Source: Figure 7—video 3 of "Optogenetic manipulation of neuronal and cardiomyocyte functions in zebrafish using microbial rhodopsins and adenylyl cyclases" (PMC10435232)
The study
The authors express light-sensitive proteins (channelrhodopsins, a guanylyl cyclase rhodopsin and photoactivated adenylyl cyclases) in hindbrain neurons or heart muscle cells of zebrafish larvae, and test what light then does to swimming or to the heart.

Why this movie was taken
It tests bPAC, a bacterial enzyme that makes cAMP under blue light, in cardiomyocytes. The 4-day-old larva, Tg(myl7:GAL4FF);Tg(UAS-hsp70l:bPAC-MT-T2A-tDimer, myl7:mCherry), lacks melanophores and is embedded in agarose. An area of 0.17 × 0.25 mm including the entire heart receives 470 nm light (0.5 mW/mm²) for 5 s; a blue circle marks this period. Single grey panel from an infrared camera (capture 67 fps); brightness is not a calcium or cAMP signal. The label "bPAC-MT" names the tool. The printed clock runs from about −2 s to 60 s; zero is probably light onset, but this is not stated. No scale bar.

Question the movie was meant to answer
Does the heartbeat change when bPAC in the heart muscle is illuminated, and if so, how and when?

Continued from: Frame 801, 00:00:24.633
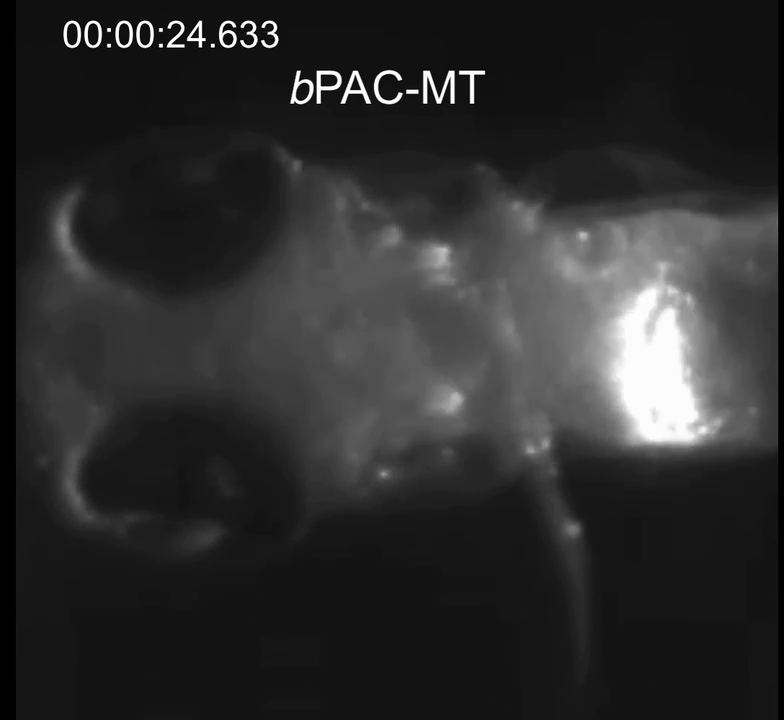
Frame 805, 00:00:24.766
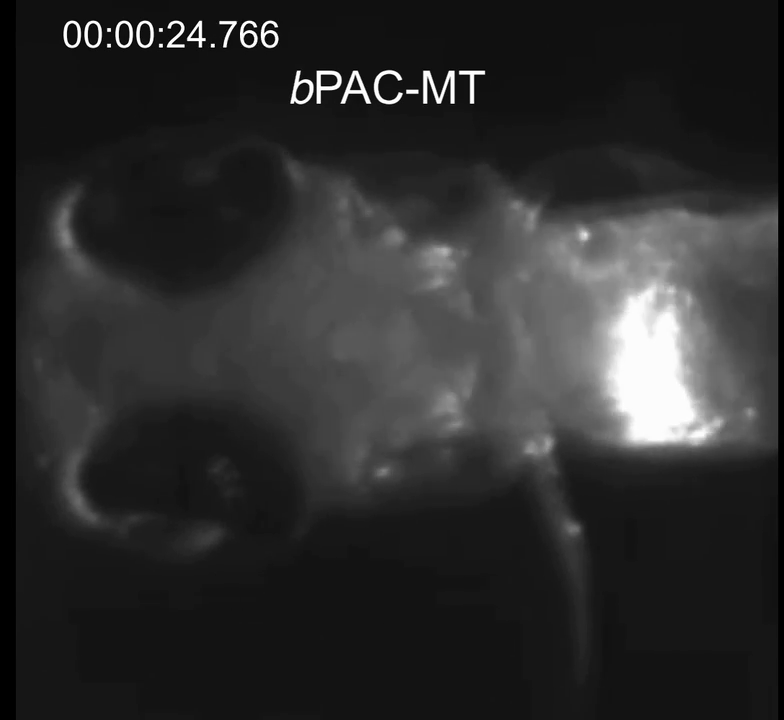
The surrounding muscles probably carry the fourth pull further, rather than releasing it. Over 0.13 s the dark band between the heart and the fins becomes broad and continuous, the bright tissue on both flanks spreads and changes shape, and the front edge of the gut region shifts slightly toward the head. The eyes stay in place, though texture within one changes slightly. So 24.633 s probably caught the pull on its way in, and this view is nearer its peak, resembling 22.500 and 22.900 s.

The rear chamber has lost its dark, sharp oval, and the pale patch ahead has returned. A beat ejecting blood forward should tend to darken the region ahead as the rear chamber pales, but both now look pale. Displacement or tilting of the heart by its surroundings explains this better, although a small beat superimposed on it remains possible.

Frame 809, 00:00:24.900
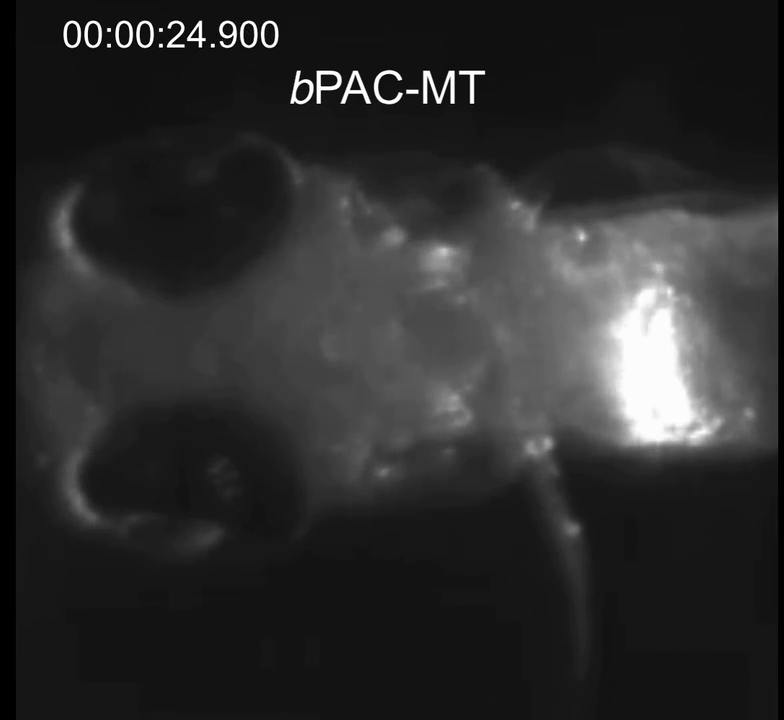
The surrounding muscles have relaxed, and the tissue around the heart recoils from the fourth pull. Within 0.13 s the dark band between heart and fins has mostly closed, leaving a trace on one side, while the bright flanking tissue and the front of the gut region swing back and the eyes hold still. This supports 24.766 s being near the peak. The whole cycle took roughly 0.4 s, resembling the earlier pulls, so throat, gill-cover or shoulder-girdle muscle remains the likeliest source.

The rear chamber is again a broad, dark oval, as at 24.500 s, and the pale patch ahead has dimmed. Both regions paled together during the pull and now darken together, which fits the heart tipping out of and back into place better than blood passing between chambers. The outline the heart returns to is filled and relaxed; whether it beat during the pull cannot be told.

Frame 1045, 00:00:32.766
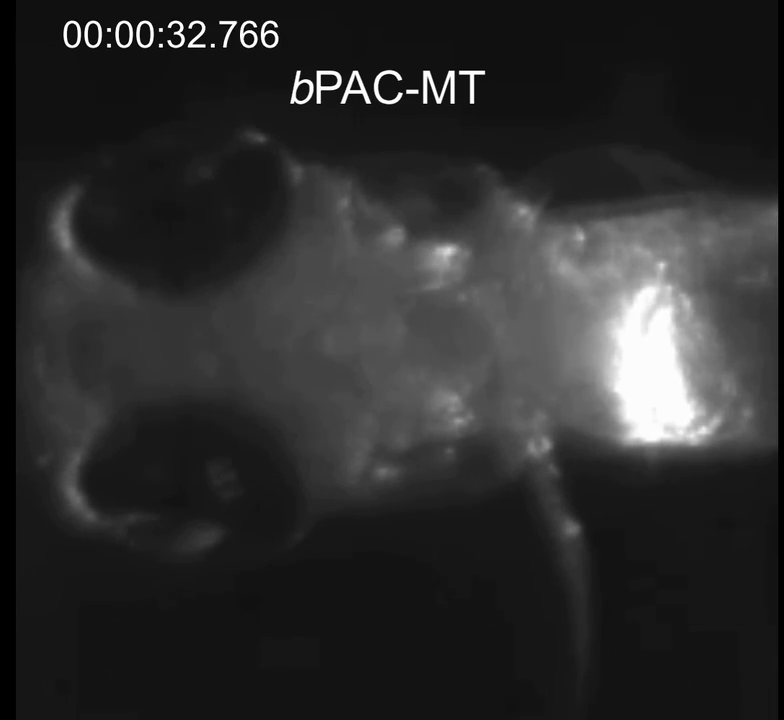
The heart is beating regularly but clearly more slowly, about 28 s after the light ended. The rear chamber makes small, well-separated contractions, roughly every 0.65 s from 26 to 29 s (about 1.6 per second) and every 0.7–0.8 s by 32 s, against every 0.4 s before light. Each one changes the chamber only slightly, so between beats it keeps the look of a broad, dark, filled oval. The pale patch ahead of it shows almost no pulse. The eyes and fin base hold still and no dark band opens, so this is the heart's own movement and the bout of muscle pulls is over.

bPAC itself should be largely inactive by now, so the continuing slowing probably rests on cAMP not yet cleared, or on PKA targets not yet reset; in neurons, a 2 s flash of a bPAC-derived cyclase raised PKA activity for about 10 minutes (PMC8522238). The longer rest in a filled shape points to a slower pacemaker or blocked excitation with weak contraction, and argues against sustained contraction from calcium overload.

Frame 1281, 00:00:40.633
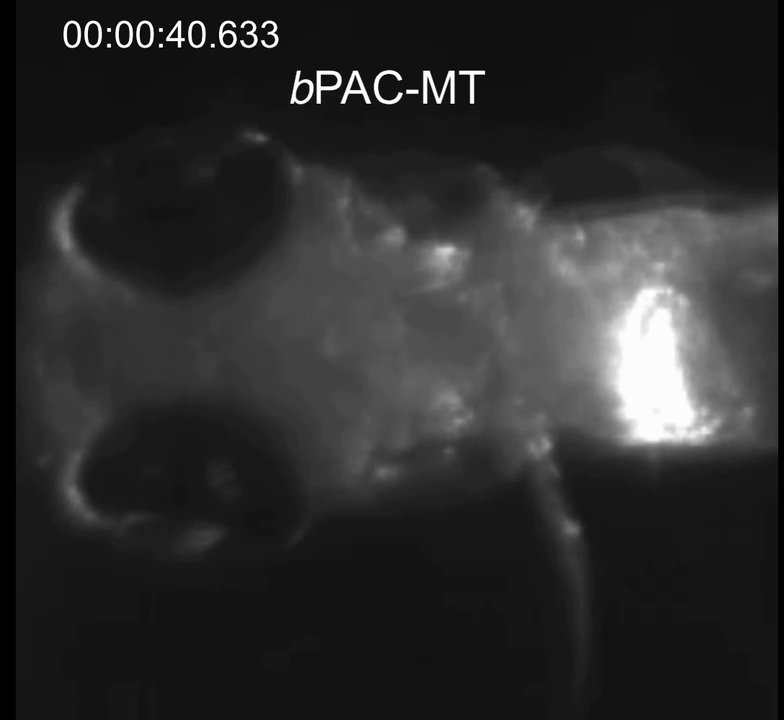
The heartbeat is failing, about 35 s after the light ended. Weak contractions of the rear chamber are clear near 33.5, 35.0 and 36.8 s, with a fainter one near 38.3 s, so the interval has stretched to roughly 1.5–1.8 s, about four times the interval before light. From then to 40.633 s no further contraction is visible and the chamber rests in its broad, filled shape. The eyes and fin base hold nearly still and no muscle pull intervenes, so these slow changes belong to the heart itself.

Each beat is also drawn out over several tenths of a second and only slightly changes the outline. The pacemaker has probably slowed progressively, or its excitation now reaches this chamber only occasionally. There is no sign that clearance of cAMP by phosphodiesterases or resetting of PKA's targets has begun to restore the rhythm.

The bright tissue behind the fins changes outline slightly, probably from gut movement, which says nothing about the heart.

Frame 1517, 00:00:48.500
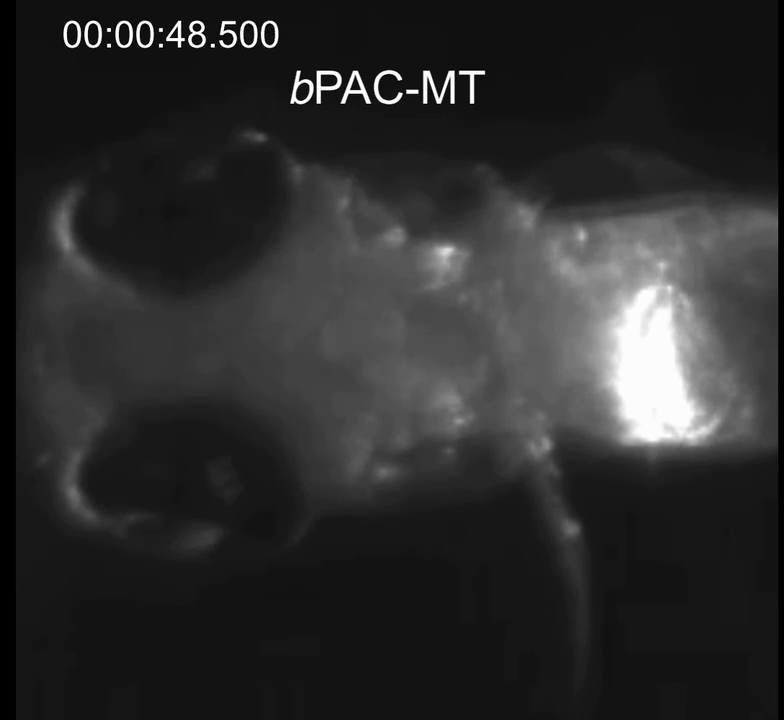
The heart makes one last visible contraction and then stops. A single slow beat of the rear chamber passes between about 41.0 and 41.6 s, some 36 s after the light ended and about 3 s after the previous faint one. From 42 to 48.5 s the chamber shows no beat at all: its outline and shading stay the same apart from a slow drift, and it changes no more from view to view than non-cardiac tissue does. The eyes and fin base stay still, and no muscle pull hides the heart.

The chamber stays broad and filled, so the arrest is in relaxation. Hearts stopped by hyperpolarization through Gi/o-coupled opsins or GtACR1 in zebrafish also stop relaxed (PMC10435233), so loss of excitation fits this better than sustained contraction; which current or conduction step is responsible is not shown. Phosphodiesterases have probably removed much of the cAMP by now, while PKA-phosphorylated proteins may reset more slowly.

The reflective tissue behind the fins changes its edge gradually, which suits slow gut movement rather than heartbeat.

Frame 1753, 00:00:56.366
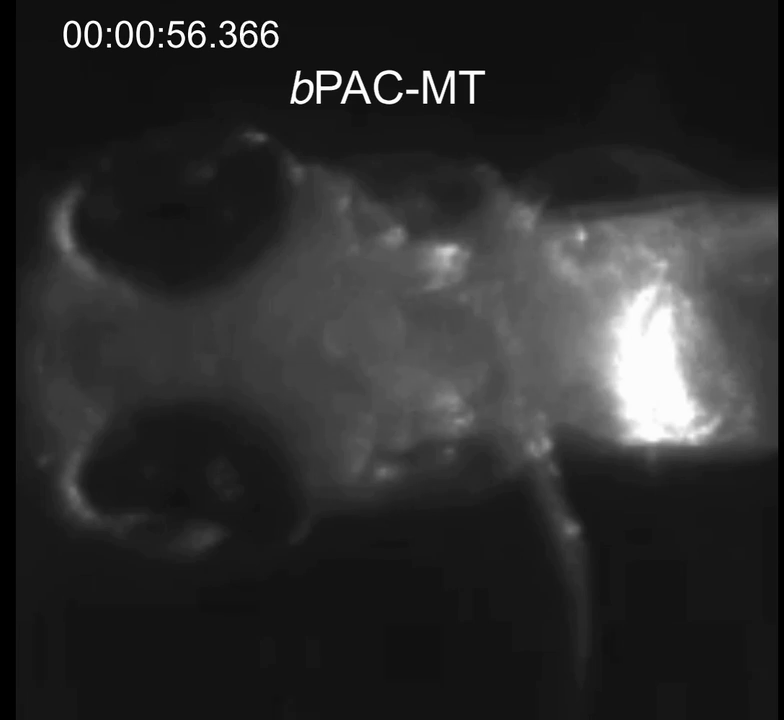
The heart stays stopped, about 51 s after the light ended. No contraction of the rear chamber is visible at any point from 48.500 to 56.366 s, although views 0.13 s apart easily caught the far weaker and slower beats of 33–41 s. The chamber remains a broad, filled oval with the pale patch ahead of it and only pales slightly and gradually, which may be settling of blood or a slight change in position. The eyes and fin base barely move and no dark band opens. The bright tissue beside the heart still shifts slowly every few seconds, so the larva is not motionless; that slow movement has no counterpart in the chamber.

This is arrest in relaxation rather than slow beating sampled at one phase. With bPAC probably inactive, any continuing block would rest on incompletely reversed downstream effects, such as PKA phosphorylation or altered ion-channel activity in the myocytes. The movie cannot show which.

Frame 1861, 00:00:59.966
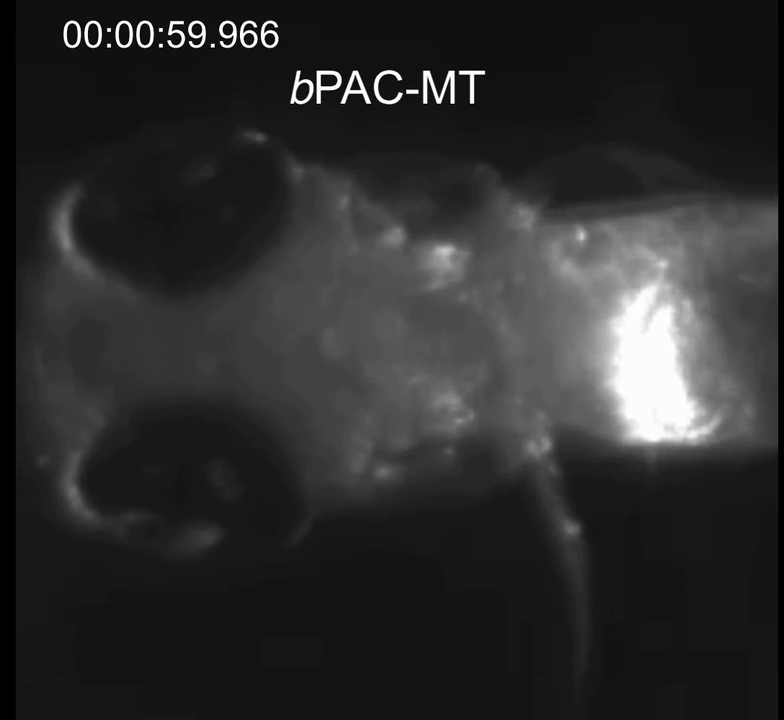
The heart ends the movie still stopped, filled and relaxed. From 56.366 to 59.966 s the rear chamber keeps a broad oval outline, with only a slow drift in shading and no contraction, while the eyes, fin base and gut region hold still. The last visible beat was near 41.3 s, so the arrest has lasted at least 18 s, and no recovery is in sight.

Taken together, the heart beat about 2.5 times per second before and during the light, slowed gradually in the dark to about 2 per second by 20 s and 1.6 per second by 27 s, then beat every 1.5–1.8 s and stopped. A response that grows for more than half a minute after a 5 s pulse suits cAMP and its targets outlasting bPAC activity. Whether pacemaker currents, conduction or calcium handling fails, and when normal rhythm returns, remains open.

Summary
Pacemaker cells at the venous inflow normally trigger each beat, and excitation crosses the atrium before the ventricle. bPAC makes cAMP directly inside cardiomyocytes, so its effects depend on slow chemistry rather than immediate current.

The heart beat about 2.5 times per second before light and throughout the pulse, which was on at 0.100 s and off by 5.033 s. It then slowed and weakened without a step: about 2.35 per second at 8–12 s, 2.2 at 12–15 s, 2.1 at 15–20 s and 1.6 at 26–29 s. The patch ahead of the main chamber stopped pulsing strongly near 15 s. From 22.500 to 24.900 s muscles around the heart probably pulled its surroundings four times, hiding any beats. Weak contractions followed near 33.5, 35.0 and 36.8 s, a fainter one near 38.3 s and a last one near 41.3 s. No beat is visible from 42 s to the end, with the chamber filled and relaxed. cAMP, or targets it modified through PKA, could have outlasted bPAC's active state.

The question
Yes. The heartbeat slowed progressively after the light and stopped. There was no measurable change in rate during the 5 s of light and no acceleration; slowing was first detectable about 3–7 s after light-off, and arrest began about 36 s after it and lasted at least 18 s, to the end of the movie. Views 0.13 s apart resolve these rates; a much faster rhythm mistaken for a slow one is unlikely because the beats become individually visible as they slow. Recovery is not filmed. This movie has no larva without bPAC under the same light. In companion work, zebrafish siblings lacking an optogenetic tool did not stop under 1 s of similarly intense light (PMC10435233), but that is shorter than the 5 s used here, so this movie alone cannot assign the change to cAMP.

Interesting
1. The slowing to arrest opposes cAMP's usual effect: light-activated Gs signalling raised cAMP and accelerated beating in mouse cells and hearts (PMC6426906). Here cAMP may suppress the pacemaker, block conduction or disturb calcium handling. The half-minute course contrasts with the same paper's GtACR1 movie, where a 0.1 s flash stops the heart almost at once and beating returns in about 1 s. Confidence is high for slowing and arrest, low for mechanism. Test with voltage and calcium imaging, no-bPAC controls, and blockers of HCN, PKA or potassium channels.

2. The patch ahead of the main chamber lost most of its pulse near 15 s, whereas the chamber behind kept contracting until 41 s. The ventricle or outflow may weaken or lose conduction before the atrium, or the heart may have tilted. Confidence is moderate for the difference, low for chamber identity. Label each chamber and blood cells, and track beat timing and flow at full frame rate.

3. Tissue at the fin base twitched irregularly from about 15.5 s, and paired tissues beside the heart pulled and recoiled at 22.5–24.9 s, while the beat was weakening. Muscles of the throat, gill cover or shoulder girdle may have responded to reduced blood flow, or moved by chance. Confidence is moderate for muscle, low for any link. Compare bout timing in larvae with and without bPAC, and repeat with skeletal muscle paralysed.

